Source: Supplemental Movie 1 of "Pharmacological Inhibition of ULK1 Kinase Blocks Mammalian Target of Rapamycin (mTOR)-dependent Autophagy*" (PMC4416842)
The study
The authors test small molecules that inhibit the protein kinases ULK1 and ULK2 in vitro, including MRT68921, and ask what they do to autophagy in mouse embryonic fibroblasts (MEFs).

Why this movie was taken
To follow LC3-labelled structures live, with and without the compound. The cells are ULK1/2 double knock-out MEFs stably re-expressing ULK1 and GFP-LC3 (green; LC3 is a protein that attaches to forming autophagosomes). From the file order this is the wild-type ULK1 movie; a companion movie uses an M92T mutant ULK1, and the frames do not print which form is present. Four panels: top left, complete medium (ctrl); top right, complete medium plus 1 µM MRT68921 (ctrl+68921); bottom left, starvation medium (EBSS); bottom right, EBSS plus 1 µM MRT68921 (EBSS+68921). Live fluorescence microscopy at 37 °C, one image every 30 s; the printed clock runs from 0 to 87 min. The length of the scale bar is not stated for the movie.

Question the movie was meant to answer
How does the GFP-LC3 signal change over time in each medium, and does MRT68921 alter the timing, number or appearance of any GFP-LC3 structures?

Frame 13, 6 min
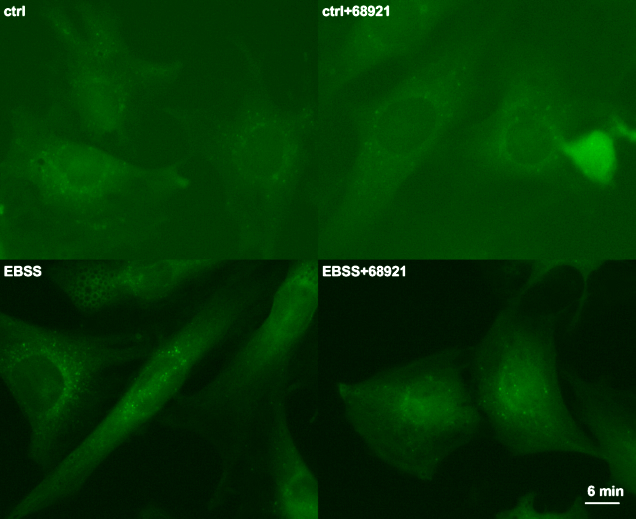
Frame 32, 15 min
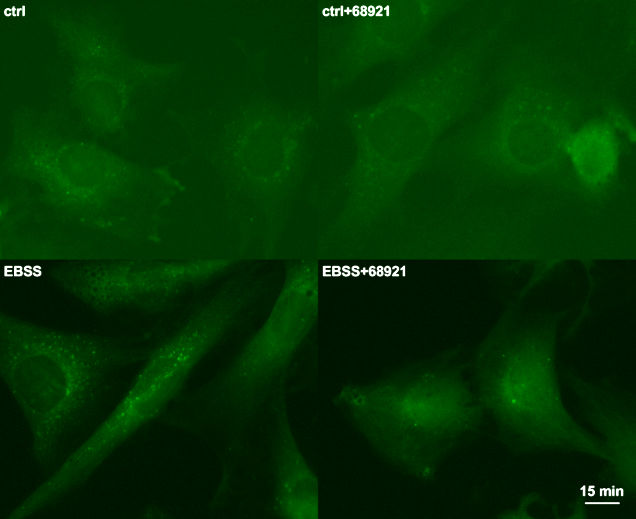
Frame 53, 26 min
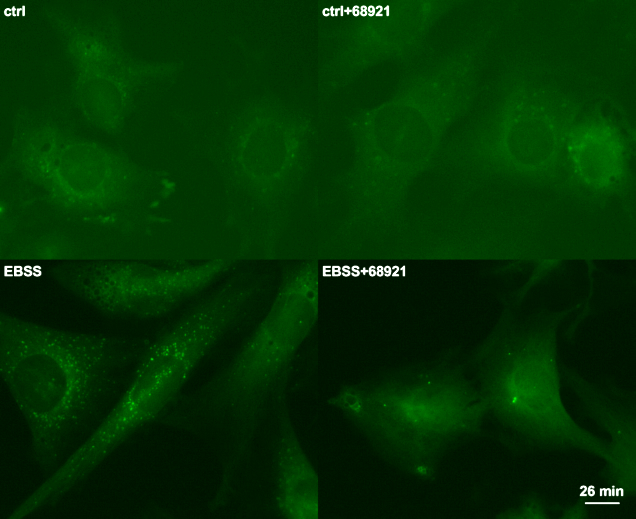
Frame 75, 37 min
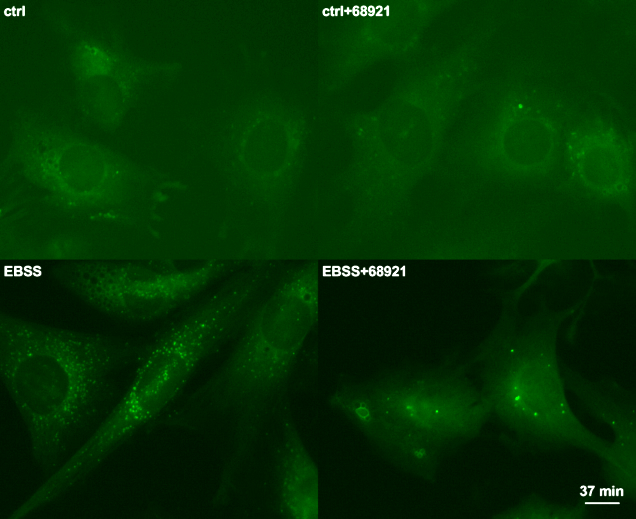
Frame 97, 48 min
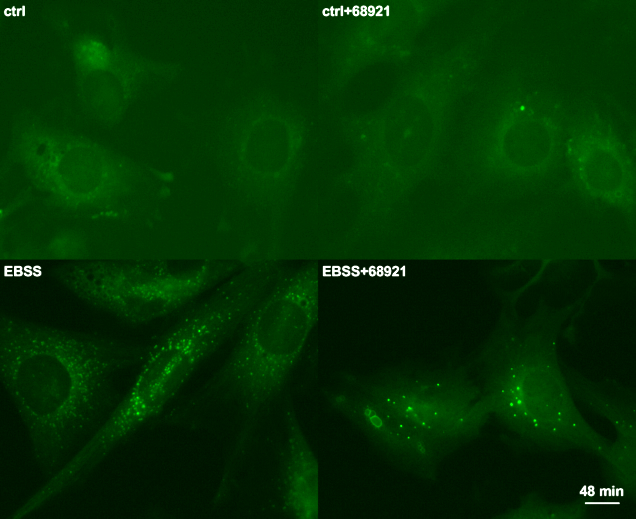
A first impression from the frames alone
Two-phase LC3 response to starvation under the ULK1 inhibitor: early loss of fine puncta, then a steep rise at a similar time in both cells. Seen: fine puncta thin out by about 15 min and few spots remain until about 31 min. Both cells then gain many bright spots, most steeply between 37 and 44 min (frames 75-90). Known: kinase-dead ULK1 has been reported to still permit LC3 structures. Inference: inhibited ULK1 may scaffold slow initiation while exit or clearance fails, so structures pile up after a delay. A simple slowdown predicts a gradual rise, so the steepness and shared timing suggest a threshold or a delayed second trigger, such as ULK-independent initiation, partial loss of drug effect, or release of another brake. A shared focus shift is the main alternative because both cells lie in one field.

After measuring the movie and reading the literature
Drug delays starvation spots, then they accumulate steadily
In starved cells given a ULK1 inhibitor, the few small LC3 spots present at the start roughly halve within about 12-20 minutes (2 of 2 cells that had them), and brighter spots build up from about 30 minutes (3 of 3 cells); the authors already reported this delay and the bright spots, and the counts show no sudden synchronous jump.

When fibroblasts are starved, LC3 moves from the cytosol onto forming autophagosomes and appears as spots. The first reader proposed that under the ULK1 inhibitor MRT68921 spots are first lost and then return in a steep, shared jump at 37-44 min, implying a threshold or second trigger.

The jump is not supported, and no z-stack exists to settle focus. The two phases are there. Fine spots roughly halve within about 12-20 min in 2 of 2 cells that had them (21.8 to 11.3, 30.6 to 15.6). A 1-pixel blur could imitate this; cell edges and background show no steady blurring, so focus is probably at most a partial cause. From about 30 min, spots increase in 3 of 3 cells. In the two fitted cells a step fits far worse than a ramp or smooth curve. The left is S-shaped; the right rises nearly steadily. Their steepest windows begin at frames 89 and 155, and half-rise comes at 48.5 and 57 min. Spots appear singly and several brighten over 5-10 min. Median brightness doubles or triples between frames 61-68 and 76-83, which may make the rise look abrupt.

In the drug-resistant M92T movie, 0 of 5 drug-treated cells show the early halving, and 4 of 5 begin gaining spots by about 20 min; one small cell is late. That ties the lag to ULK1 inhibition, with spread: 1 of 3 undrugged wild-type cells is also late.

What differs early is replacement, not disappearance. Of tracks present at the start, 23 of 31 were gone by frame 30 with drug and 54 of 80 without; new tracks per starting track were 0.97 and 1.8. Results against a simple reading: drug in complete medium gave no net loss, new tracks did not fall sharply after the start, and late spots did not last measurably longer than in untreated cells. Clearance, residual kinase activity and stalling are therefore untested here.

The paper already offers this account. It states that structures accumulate only after 30 min in wild-type but not M92T cells, that they are brighter, and that residual activity may permit initiation but not maturation. Fig. 4A shows the right cell losing fine spots by 15 min, without comment. The same laboratory later saw the 30-min delay again, with structures held in omegasomes over 20 min. What remains is a count of an early dip in two cells from one field.

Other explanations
1. Threshold or second trigger at 37-44 min. For: S-shaped left cell. Against: step fits much worse in 2 of 2, steepest windows 33 min apart, half-rise 8.5 min apart, gradual new tracks. About 7%.
2. Shared focus change. For: one field; 1 px blur mimics the early loss. Against: no steady blurring of edges, sharp survivors, late spots grow singly. Partial cause of early loss about 25%; cause of the rise under 3%.
3. Cell-to-cell variation unrelated to drug. For: 1 of 3 undrugged EBSS cells also rises late (hinge 28-33 min, half-rise 39-42.5 min, with a change of shape or focus), and 1 of 5 M92T drug cells rises at about 35 min. Against: the other two EBSS cells start at about 5-10 min, and the same laboratory found the 30-min delay again. About 12%.
4. Drug wearing off. Against: late spots stay bright, and phospho-ATG13 is still low at 1 h in Fig. 1B. About 5%.
5. Off-target kinases: many are inhibited at 1 uM (Fig. 2A). Against for the delay: M92T cells mostly lack it. About 6%.
6. Bleaching or display scaling: diffuse signal changes slowly with no jump. Unlikely. Brightness between panels may be affected by scaling.

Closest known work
Nearest besides the source: PMC7652397 (opened by passages; same laboratory, 2020). GFP-LC3/mCherry-DFCP1 MEFs in EBSS with MRT68921: puncta take much longer and appear at about 30 min, stay in omegasomes over 20 min and enlarge. Same delay and pile-up; the passages read say nothing of early loss of starting spots.
PMC4416842 (source, opened): same movie; reports delay, brightness, proposed stalling; does not count the early loss.
PMC6625982 (word search only, no match): LC3 structures in autophagy-deficient cells.
PMC6562811 (abstract opening only): ER-targeted Beclin 1 supports autophagosomes without ULK1/2.
Left as new: only per-cell counts of the early loss and of the ramp shape.

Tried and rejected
Synchronous step: rejected by fits and window slopes. Sharp early fall in births: withdrawn, because its first bin included spots already present; recounted in a check. Track lifetime as a test of stalling: no difference from EBSS, inconclusive. Ruffle/ring in the left cell: its starting edge region excluded (x<385), though it later moves inward and may add a few counts. Whole-panel statistics included label text and were replaced. First M92T hinge fits hit the window boundary; refitted from frame 1.

